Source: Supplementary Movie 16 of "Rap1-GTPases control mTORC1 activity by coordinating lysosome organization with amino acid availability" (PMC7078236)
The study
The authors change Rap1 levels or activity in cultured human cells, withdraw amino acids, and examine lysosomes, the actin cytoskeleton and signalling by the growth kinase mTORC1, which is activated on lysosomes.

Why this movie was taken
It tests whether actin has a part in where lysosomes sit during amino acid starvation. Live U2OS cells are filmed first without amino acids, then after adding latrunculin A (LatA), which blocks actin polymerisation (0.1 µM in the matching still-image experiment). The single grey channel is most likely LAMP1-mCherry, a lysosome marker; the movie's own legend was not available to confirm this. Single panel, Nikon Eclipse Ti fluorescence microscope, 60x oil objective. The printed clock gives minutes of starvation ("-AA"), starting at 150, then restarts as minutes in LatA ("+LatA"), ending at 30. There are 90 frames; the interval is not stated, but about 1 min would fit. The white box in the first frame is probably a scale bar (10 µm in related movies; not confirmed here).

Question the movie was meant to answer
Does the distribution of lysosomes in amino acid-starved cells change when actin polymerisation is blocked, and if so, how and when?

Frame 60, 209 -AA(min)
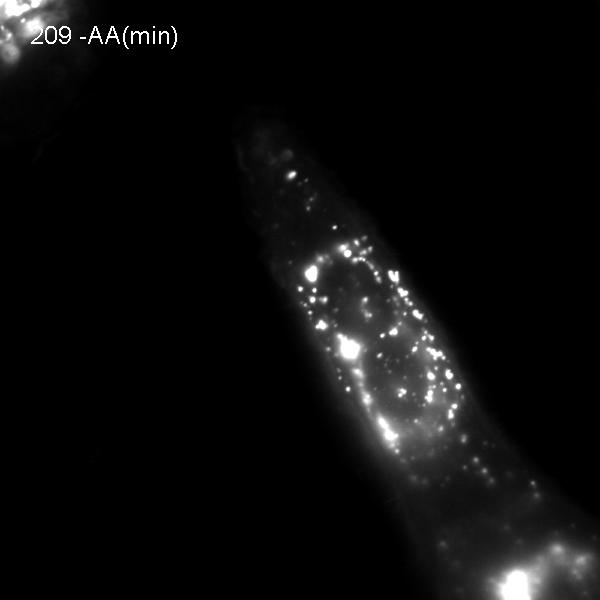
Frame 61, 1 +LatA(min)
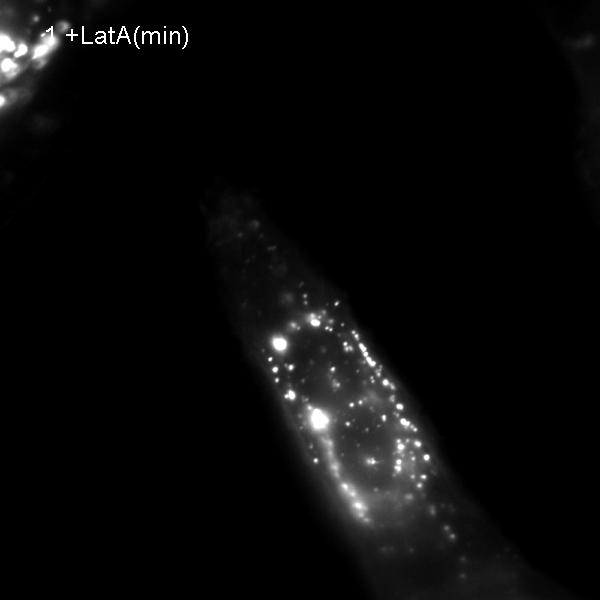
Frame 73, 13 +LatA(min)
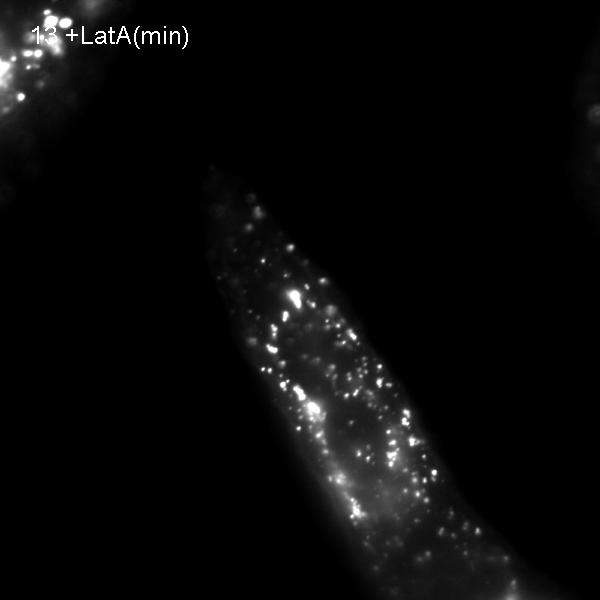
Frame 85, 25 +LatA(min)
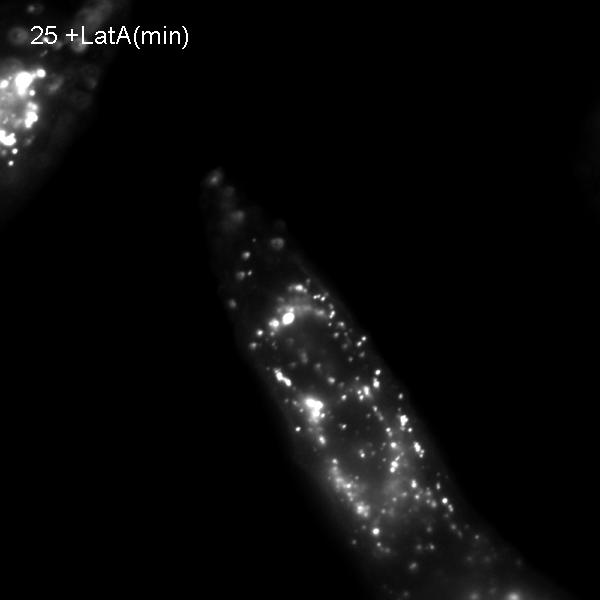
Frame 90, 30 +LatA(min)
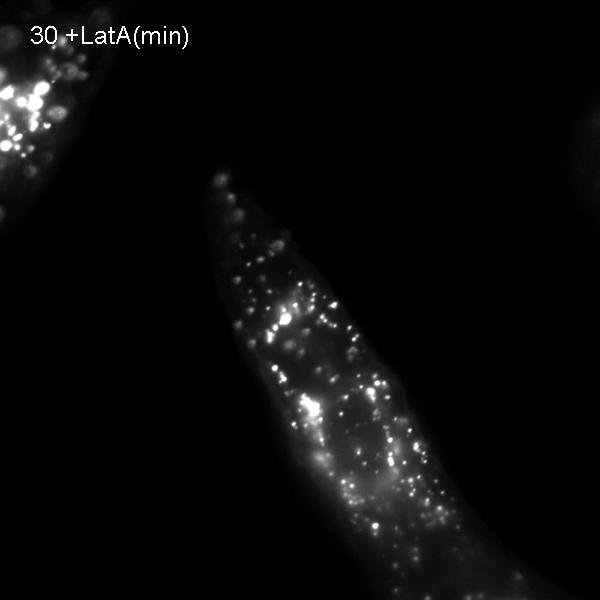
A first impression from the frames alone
Lysosome mobility rises throughout the cell within minutes of LatA, together with spread into the arm. Seen: for an hour before the drug, many lysosomes over and beside the presumed nucleus barely move and the bright clusters sit close to it. From about 4-5 min LatA the perinuclear pattern loosens. By 7-13 min puncta reach nearly to the arm tip, and the wider state then holds to 30 min. The notes record that minute-to-minute displacement about doubles. Known: LatA sequesters G-actin, so dynamic filaments are lost within minutes while microtubules largely persist. Inference: actin confines lysosomes everywhere in the cell body during starvation, and dispersal is a consequence of release. Movement levels off after about 10-13 min, which suggests a new balance of motors rather than progressive collapse. One cell and no vehicle control limit the claim.

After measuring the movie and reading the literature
Blocking actin makes a starved cell's lysosomes move more
In one starved human cell, lysosomes began moving about one and a half times as far each minute and spread towards the cell's ends within about five minutes of an actin-blocking drug, two effects the source paper already reports.

The deciding test is missing: no starved cell given vehicle was filmed, and the finding rests on 1 of 1 cell. What was seen in that cell is real; why it happened is not tested by this movie.

The movie asks whether actin helps keep lysosomes near the nucleus during amino acid starvation. The first reader saw lysosomes become more mobile throughout the cell soon after latrunculin A, while spreading into the arm.

The field jumps when the drug goes in, so I aligned the halves and removed drift. For 59 minutes the median step of the 80 brightest lysosomes was 1.55 pixels per frame, with 15-frame averages of 1.36-1.67. In the drug it rose to 2.7, dipped to 2.2, then rose again. Three linking limits and a measure without tracking agree, and blurring the later frames keeps the effect. Both halves of the cell body take part. The arm has too few lysosomes to say. Arm lysosomes, down to about 5 before the drug, rose to 12 and then 20.

Several results weaken the original wording. Some lysosomes entered the arm before the drug, outward drift was brief, and there is no plateau. Of three outside comparisons, two fit: the LatA cell in Movie 8 is livelier than the DMSO cell in Movie 7, though their image correlation at 60 seconds is almost equal, and starved Movie 1 slows down. Starved Movie 2 stays as mobile without drug.

Loss of some dynamic actin is the likely cause, because the authors' DMSO-controlled cells show the same redistribution (33 vs 30 cells) and higher mobility. But thick fibres remain in their drug-treated starved cells, and the drug does not spread lysosomes in wild-type Rap1 cells. 'Release from confinement' is not shown: displacement grew at lags of 1-7 minutes while its scaling did not measurably change. I withdraw my statement that growth was equal along and across the cell, since the answer depends on the linking limit.

The finding is not new. The paper states both effects and cites this movie for the second. The nearest outside paper, van Bommel and colleagues, saw the mobility effect in neurons before and after LatA. Cytochalasin D did not raise vesicle diffusion in fibroblasts. What is left is a minute-scale time course in one cell, which needs vehicle-controlled repeats with labelled actin.

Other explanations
1. Medium addition, handling or temperature (about 20%): untestable here, and the field moved at addition. Against: DMSO-controlled populations; the change builds over about 10 min and does not decay.
2. Focus or cell thickness as main cause (about 5%): sharpness rose 1.34 to 1.57, and tip puncta are blurred. Against: effect survives blurring.
3. Spontaneous late outward phase (about 5%): some arm entry before the drug; Movie 2 shows starved cells can be as mobile. Against: 59 flat frames here.
4. Jitter, deformation or linking error (under 3%): drift removed, jitter up to 0.78 px, three linking limits agree, mask area steady.

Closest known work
PMC7078236 (source, opened by passages and figures): reports both halves. Left as new: only the minute-scale time course of both in one starved cell.
PMC6669925 (opened), nearest outside paper: 'Latrunculin A treatment leads to an increased mobility of lysosomes', before/after in the same dendrites (8 segments, 6 cells). Differs: neurons, 5 uM, not starved, directed runs scored.
PMC6125338 (opened): cytochalasin D about halved small-scale vesicle diffusion in fibroblasts (called not significant); opposite direction, different drug, vesicles and time scale.
PMC12849086 (opened): Rap1 loss increases lysosome motility; no latrunculin passage found.
PMC60772 (Cordonnier 2001): seen as a reference, could not be opened.

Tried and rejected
Jitter, noise, blur, threshold and linking as causes: rejected. My earlier claim of equal growth along and across the cell: withdrawn, because the axial/transverse ratio is 1.26-1.40 before and 1.50-1.55 after with a 9 px limit, but unchanged with 6 px (1.35-1.50, then 1.29-1.35), so undecided. Upper half responding before the lower: 2.54 vs 1.31 px over three frames, less clear after blur (2.12 vs 1.57), not claimed. Neighbour cell as second case: correlation falls 0.66 to 0.20 during LatA but no pre-drug value was measured, not counted. Physical units: box not trusted, pixels used.

